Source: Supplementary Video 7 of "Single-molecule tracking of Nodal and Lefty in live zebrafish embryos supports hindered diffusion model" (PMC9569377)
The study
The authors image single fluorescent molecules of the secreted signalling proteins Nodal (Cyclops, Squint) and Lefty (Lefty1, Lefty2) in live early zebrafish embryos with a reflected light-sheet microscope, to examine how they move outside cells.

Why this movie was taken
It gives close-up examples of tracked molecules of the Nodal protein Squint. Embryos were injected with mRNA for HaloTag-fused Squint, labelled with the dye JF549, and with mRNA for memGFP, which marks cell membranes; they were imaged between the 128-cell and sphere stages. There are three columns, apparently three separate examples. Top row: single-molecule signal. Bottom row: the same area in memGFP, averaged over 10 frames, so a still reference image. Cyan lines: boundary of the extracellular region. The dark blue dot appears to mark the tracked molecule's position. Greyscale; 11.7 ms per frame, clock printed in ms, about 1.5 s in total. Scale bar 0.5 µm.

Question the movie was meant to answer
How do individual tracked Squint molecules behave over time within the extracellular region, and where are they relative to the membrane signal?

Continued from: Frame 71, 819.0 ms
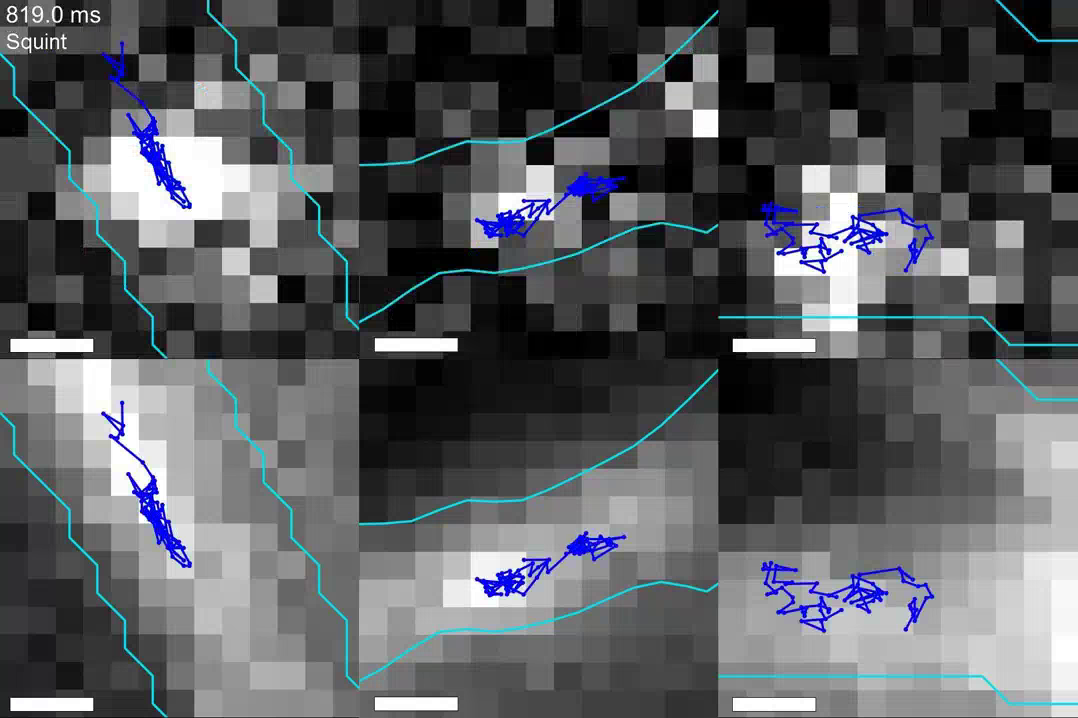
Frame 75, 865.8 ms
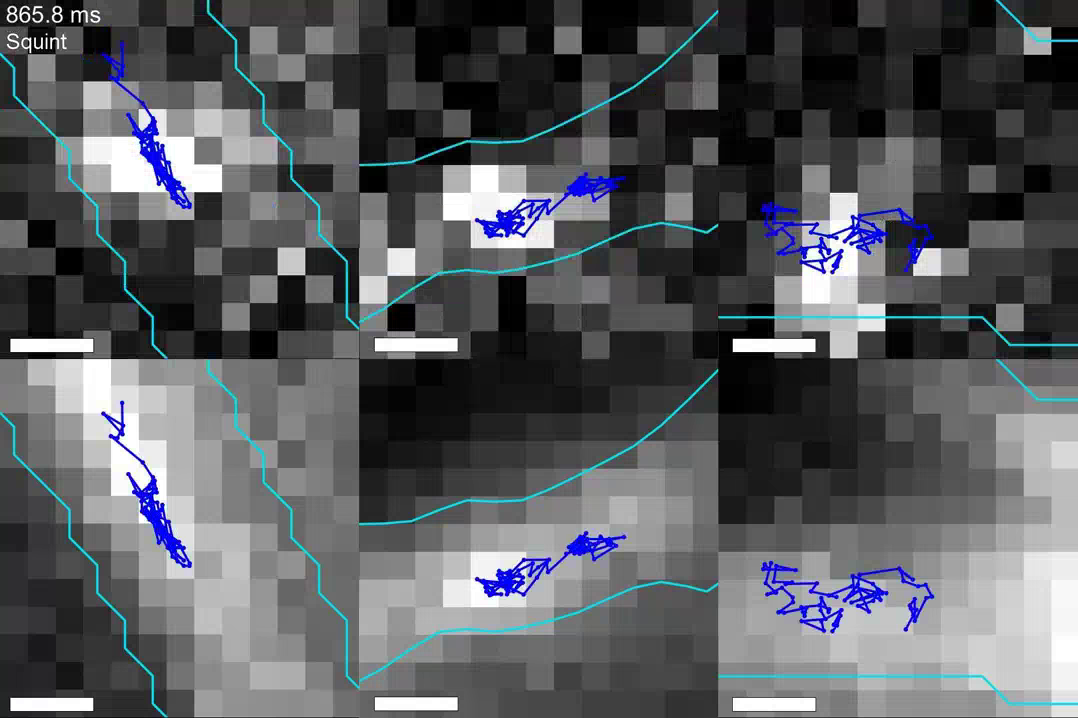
Squint in the second example has not escaped its hold: by 842 ms its spot is back over its earlier cluster beside the brightest memGFP patch, and it stays nearby through 866 ms. The shift I described as a loosening now looks like a short excursion followed by return. That fits a carrier confined to a membrane patch, or brief release and recapture, better than continued wandering along the band.

The third Squint makes short steps back and forth, ending within about 0.2 µm of where it was and still well short of free diffusion. Its signal remains stretched toward the nearby boundary and looks almost two-part at 854 ms. Because this recurs over several frames, motion blur in one exposure is an incomplete explanation; a second Squint close by is possible, but noise or defocus could also contribute, making its fine steps less certain.

The first Squint shuttles over about 0.2 µm within its established path along the memGFP ridge, remaining confined.

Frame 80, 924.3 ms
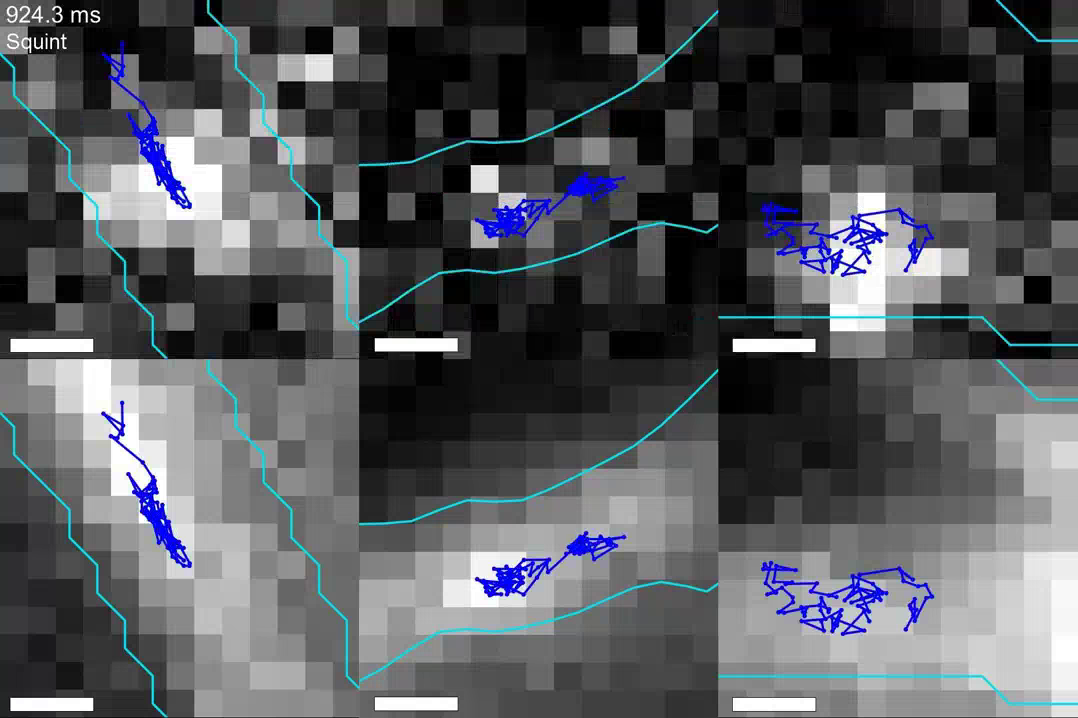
Squint in the third example keeps wandering slowly, taking back-and-forth steps of up to about 0.2 µm that leave it about 0.2 µm closer to the side of the gap where its track began, still roughly parallel to the nearby boundary. It is now back among positions it held before its outward run some 500 ms earlier, which again fits undirected lateral mobility. Its signal remains stretched toward the boundary and is brightest close to it around 889–901 ms, before a long streak spans the track and the boundary at 924 ms. Such persistence makes passing noise a weaker explanation. A second, slow Squint nearby is plausible, but defocus could also elongate the spot, so this track may mix two molecules.

The second Squint remains around its site beside the brightest memGFP patch, some 500 ms after first arriving, apart from brief excursions. It nearly fades at 913 ms and only a trace is visible at 924 ms; blinking or defocus would explain this without release, so its last positions are unreliable.

The first Squint shuttles back and forth along the memGFP ridge within its established path, still confined.

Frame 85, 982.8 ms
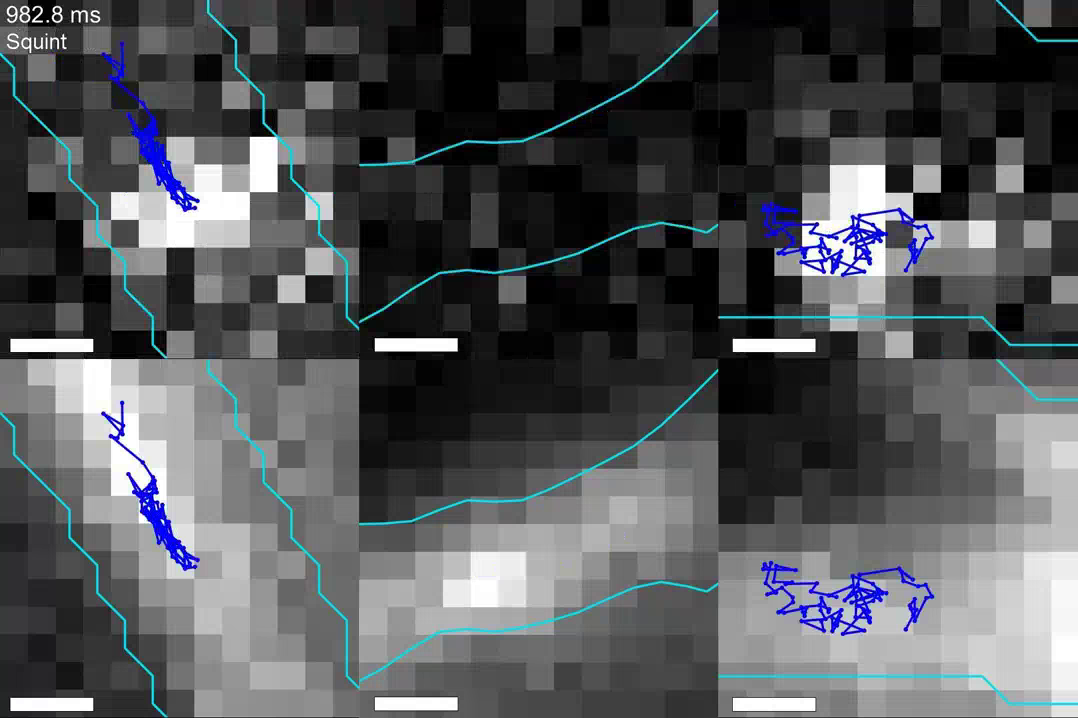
Squint in the second example gives its clearest sign of still being held, then vanishes. Its spot brightens again at 936 and 948 ms over the same cluster, so the near-loss at 913–924 ms was temporary. By 959 ms both spot and track are gone, and the spot does not return through 983 ms. It therefore stayed around this site beside the brightest memGFP patch for some 540 ms, apart from brief excursions. Such an abrupt loss from a bright spot suggests one dye bleaching, but release into the fluid or movement out of the light sheet would look the same, so 540 ms is only a minimum for the hold.

The first Squint reaches slightly past the far end of its path, by under 0.1 µm, and otherwise remains confined. Its signal becomes broad and irregular across the gap from 959 ms, making such a small extension uncertain.

The third Squint adds only short steps within ground already covered. Its elongated signal changes from brightest near the boundary to brightest over the track by 983 ms, leaving two nearby molecules plausible but unproven.

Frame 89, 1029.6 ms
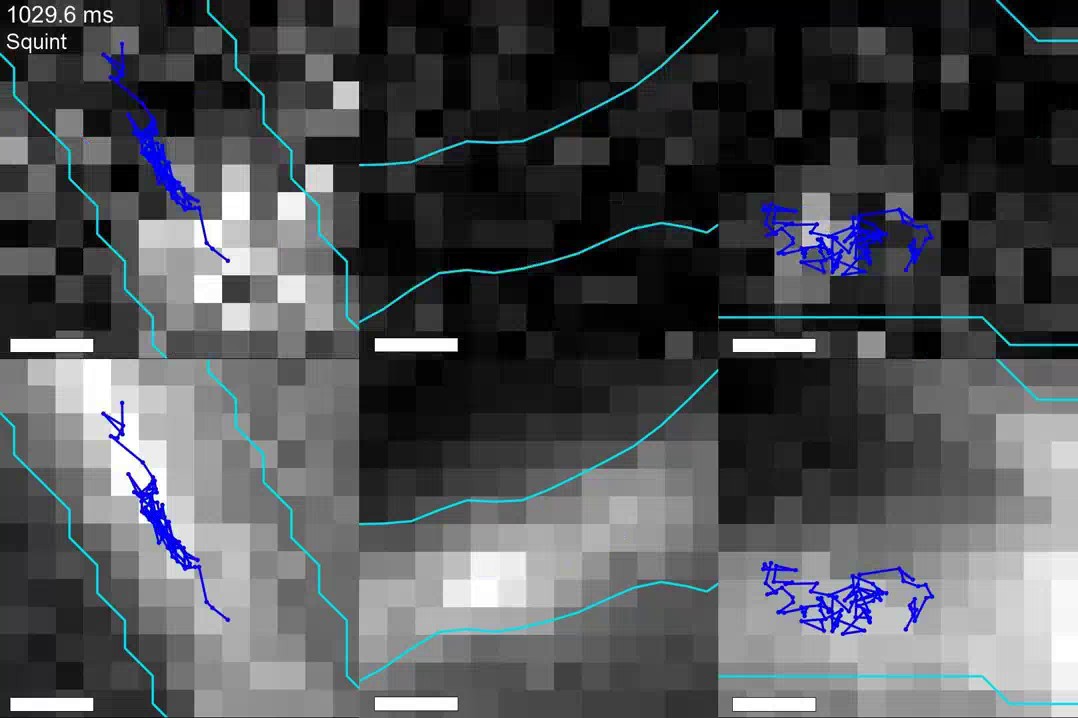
Squint in the first example breaks out of the path it had kept to for some 900 ms. After 994 ms it steps about 0.2 µm past the far end, then adds two shorter steps, ending roughly 0.35 µm beyond its old limit and still broadly along the memGFP ridge, where that signal is weaker. Its bright patch shifts the same way, so the move is probably real and its confinement was temporary rather than permanent. The steps are well short of typical free diffusion, so Squint may have crossed into a neighbouring membrane domain with its carrier, or briefly let go and been recaptured. By 1030 ms its signal is broad, weaker and broken up, probably through defocus or a second molecule, making the last step unreliable.

The third Squint moves about 0.25 µm outward again, over ground already visited, and at 1030 ms its total signal falls to about a third within one frame without vanishing. So sharp a partial loss fits one of two labelled Squints bleaching or leaving, which would also suit the stretched spot, though a blink or a shift out of focus cannot be excluded.

The second Squint does not reappear, which fits bleaching or departure better than a brief blink.

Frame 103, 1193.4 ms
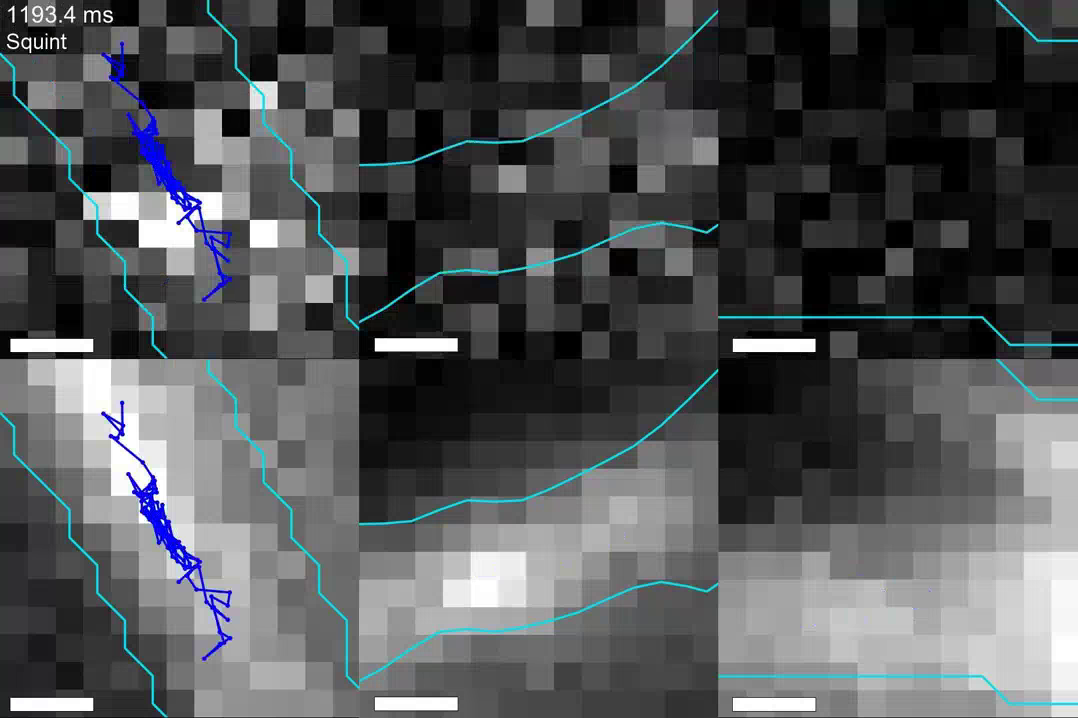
Squint in the first example comes back after leaving its confined zone, so what I called a breakout now looks more like a long excursion. It moves farther along the membrane until about 1088 ms, reaching roughly 0.55 µm beyond its old limit. It then turns, pauses, and by 1193 ms has returned to the end of its old path in steps of up to about 0.2 µm, with its signal shifting the same way. Retracing the route fits a mobile receptor or proteoglycan moving between leaky membrane domains, though repeated release and nearby recapture could do the same. Its signal is dim at 1135 ms and spread across the gap at 1193 ms, so the fine steps are uncertain.

The third Squint stays at its reduced brightness for three frames, to 1053 ms, and at 1065 ms both track and spot are gone and do not return. This two-step loss fits two dyes bleaching one after the other, from two labelled Squints close together or paired in one complex, although release or departure from the light sheet could explain the last step. Its local stay of over a second is therefore a minimum. The second remains absent.

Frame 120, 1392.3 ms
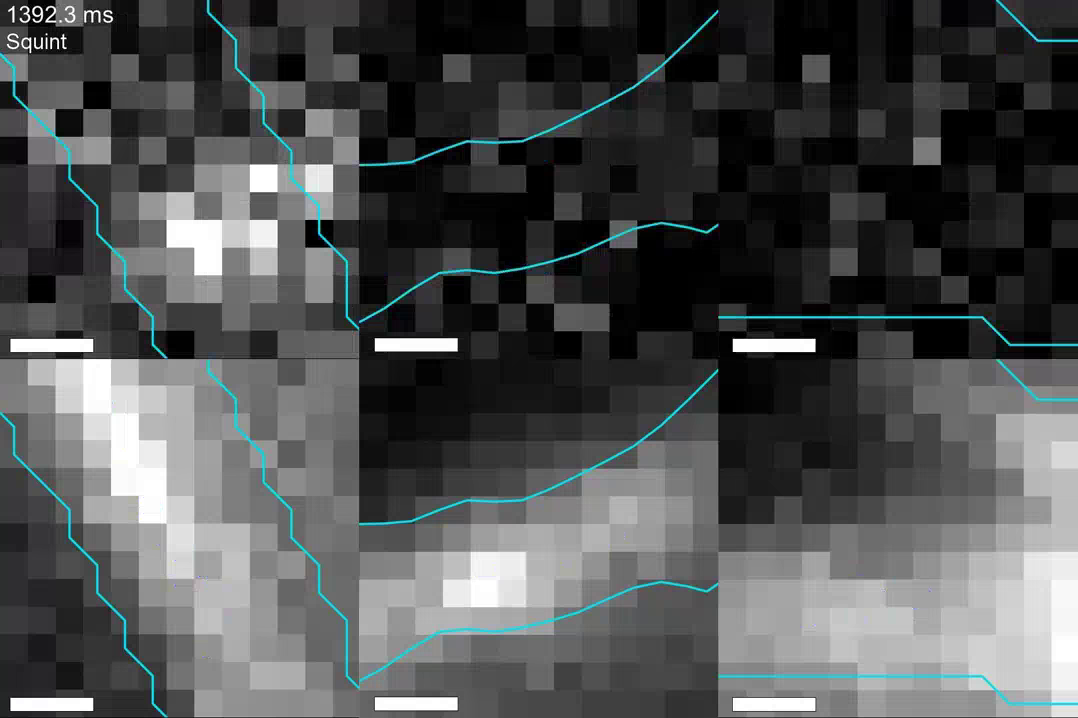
Squint in the first example re-enters its old path after its excursion. It moves about 0.3 µm back along the ridge between about 1205 and 1252 ms, pauses there until about 1299 ms, then steps to the old path's end and back, with slight sideways spread off the memGFP ridge. Return followed by renewed confinement, now lasting about 175 ms to the last tracked position at 1369 ms, fits a carrier, probably a receptor or proteoglycan, moving between leaky membrane domains, though release and recapture nearby remains possible.

This gap probably holds more than one Squint. Signal floods around the track at 1228 ms, forms a streak of over 1 µm along the ridge at 1263 ms, and is bright beyond the track's starting end at 1287 ms, while the tracked position pauses. A second molecule sliding along the membrane would explain that order, but defocus could contribute, and the two may have been swapped in the track.

The track is gone by 1381 ms, yet in that same frame a compact bright patch appears about 0.4 µm farther along the ridge, on ground visited during the excursion, and it lies about 0.35 µm from the last tracked site at 1392 ms. That exceeds any step in this track, so either Squint made one larger hop that broke the track or a second molecule took its place; bleaching or release need not be involved.

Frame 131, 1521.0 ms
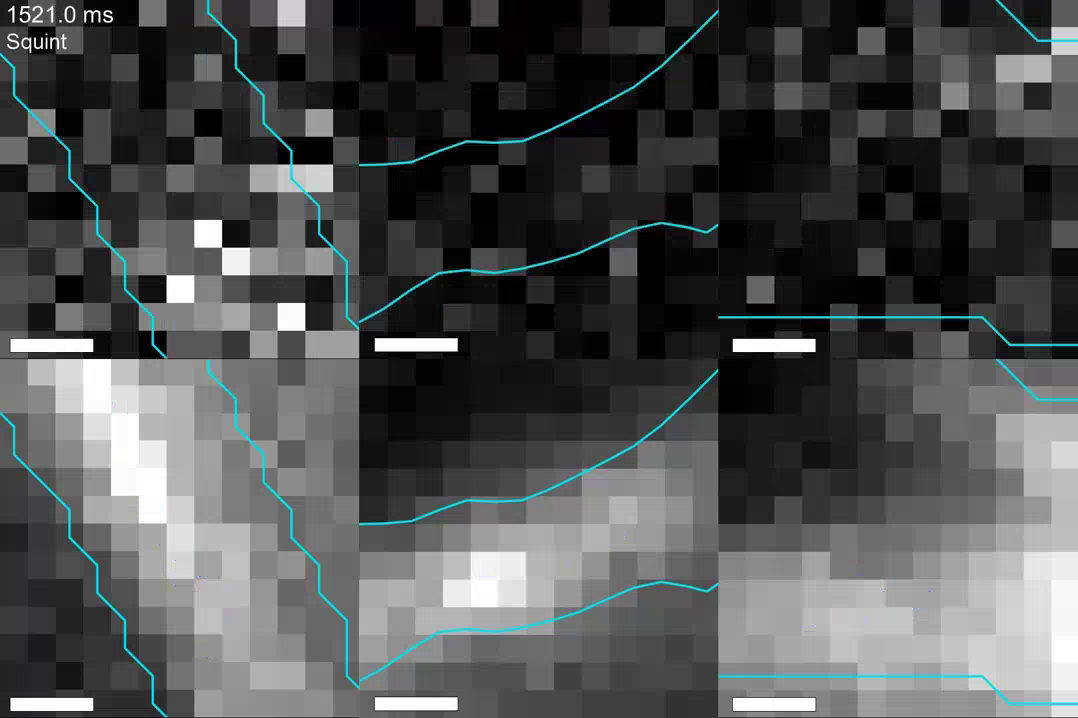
Signal in the first example outlasts the track, but not at the last tracked site. It stays mostly 0.3–0.45 µm farther along the ridge, where Squint had gone on its excursion, until about 1474 ms, and is compact again at 1439 ms. One reading is the same molecule hopping back to that region and being held there for about 100 ms; another is a second Squint, since this gap probably contains one. The patch nearly disappears by 1498 ms, and only scattered bright pixels lie around the site at 1521 ms, so blinking, defocus, bleaching and release cannot be separated.

The second and third molecules stay absent, now for some 570 and 470 ms, which fits bleaching or departure rather than blinking. Faint signal deeper in the third gap at 1521 ms may be another, fast-moving Squint or noise.

Across all three examples, Squint stays local for 0.9 s or more, pausing and shifting slowly near membrane. That fits binding to mobile surface partners, but tracking favours such slow molecules, so the freely diffusing fraction remains unknown.

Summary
Squint is a secreted Nodal ligand, and its spread between blastoderm cells should depend on how long it diffuses in the gaps versus being held on cell surfaces. All three tracked molecules stayed local far longer than free ligand should, yet none was fixed. The first wandered briefly, then shuttled along the memGFP ridge until about 994 ms, ranged roughly 0.55 µm beyond its old limit by 1088 ms, and returned by 1193 ms. It re-entered its old path and was tracked to 1369 ms; untracked signal then appeared about 0.4 µm farther along the ridge and lasted until about 1474 ms. The second held one site until about 363 ms, moved roughly 0.5 µm in some 60 ms, then stayed mostly beside the brightest memGFP patch until lost after 948 ms. The third wandered through temporary stops with repeated reversals, lost about two thirds of its signal at 1030 ms and vanished after 1053 ms. The tracks spread at roughly 0.1–0.2 µm²/s, against about 40 µm²/s reported for free Nodal [PMC9612913], but clearly more than two tightly fixed Cyclops molecules in the companion movie. This fits Squint bound to laterally mobile surface partners, probably receptors or proteoglycans, though repeated release and nearby recapture remains possible.

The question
The movie answers this partly. It clearly shows that these Squint molecules linger within about 0.9–1.6 µm, alternating pauses and short relocations: compare 409.5, 713.7 and 982.8 ms, where new steps largely fill ground already visited. Membrane association is suggested. The first path follows the memGFP ridge, and the second sits by a bright patch at 713.7 ms. The third lies on broad, moderate memGFP signal, which is weaker evidence. The memGFP image is a still average, and the gap is probably near the resolution limit, so binding, or which cell's membrane is involved, cannot be shown. Three slow molecules, chosen as examples of binding, say nothing about the fast fraction.

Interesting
First, Squint switches between holding sites: the second molecule's move between about 363 and 421 ms links two long holds and includes one step of nearly 0.3 µm. It could reflect membrane domains or release and recapture. I am moderately sure of the switch, unsure of its cause. Two-colour tracking with receptors or proteoglycans, heparinase treatment and oep mutants could test it.

Second, the first molecule moves mostly along the ridge, whereas the third also spreads sideways. This could mean an edge-on membrane in one gap and a tilted one in the other, or a barrier guiding movement. My confidence is low; three-dimensional tracking with simultaneous memGFP imaging would help.

Third, a second Squint may sit close to a tracked one. Signal stretches in the third gap from about 819 to 983 ms, and that spot is then lost in two abrupt steps, at 1030 and 1065 ms; in the first gap signal spreads at 1228–1287 ms. It could mean a shared binding site, Squint paired in one complex, or chance crowding from overexpression. My confidence is low to moderate for the third gap and low for the first, since defocus or blinking could mimic it. Sparse two-colour Halo labelling and lower mRNA doses could test it.

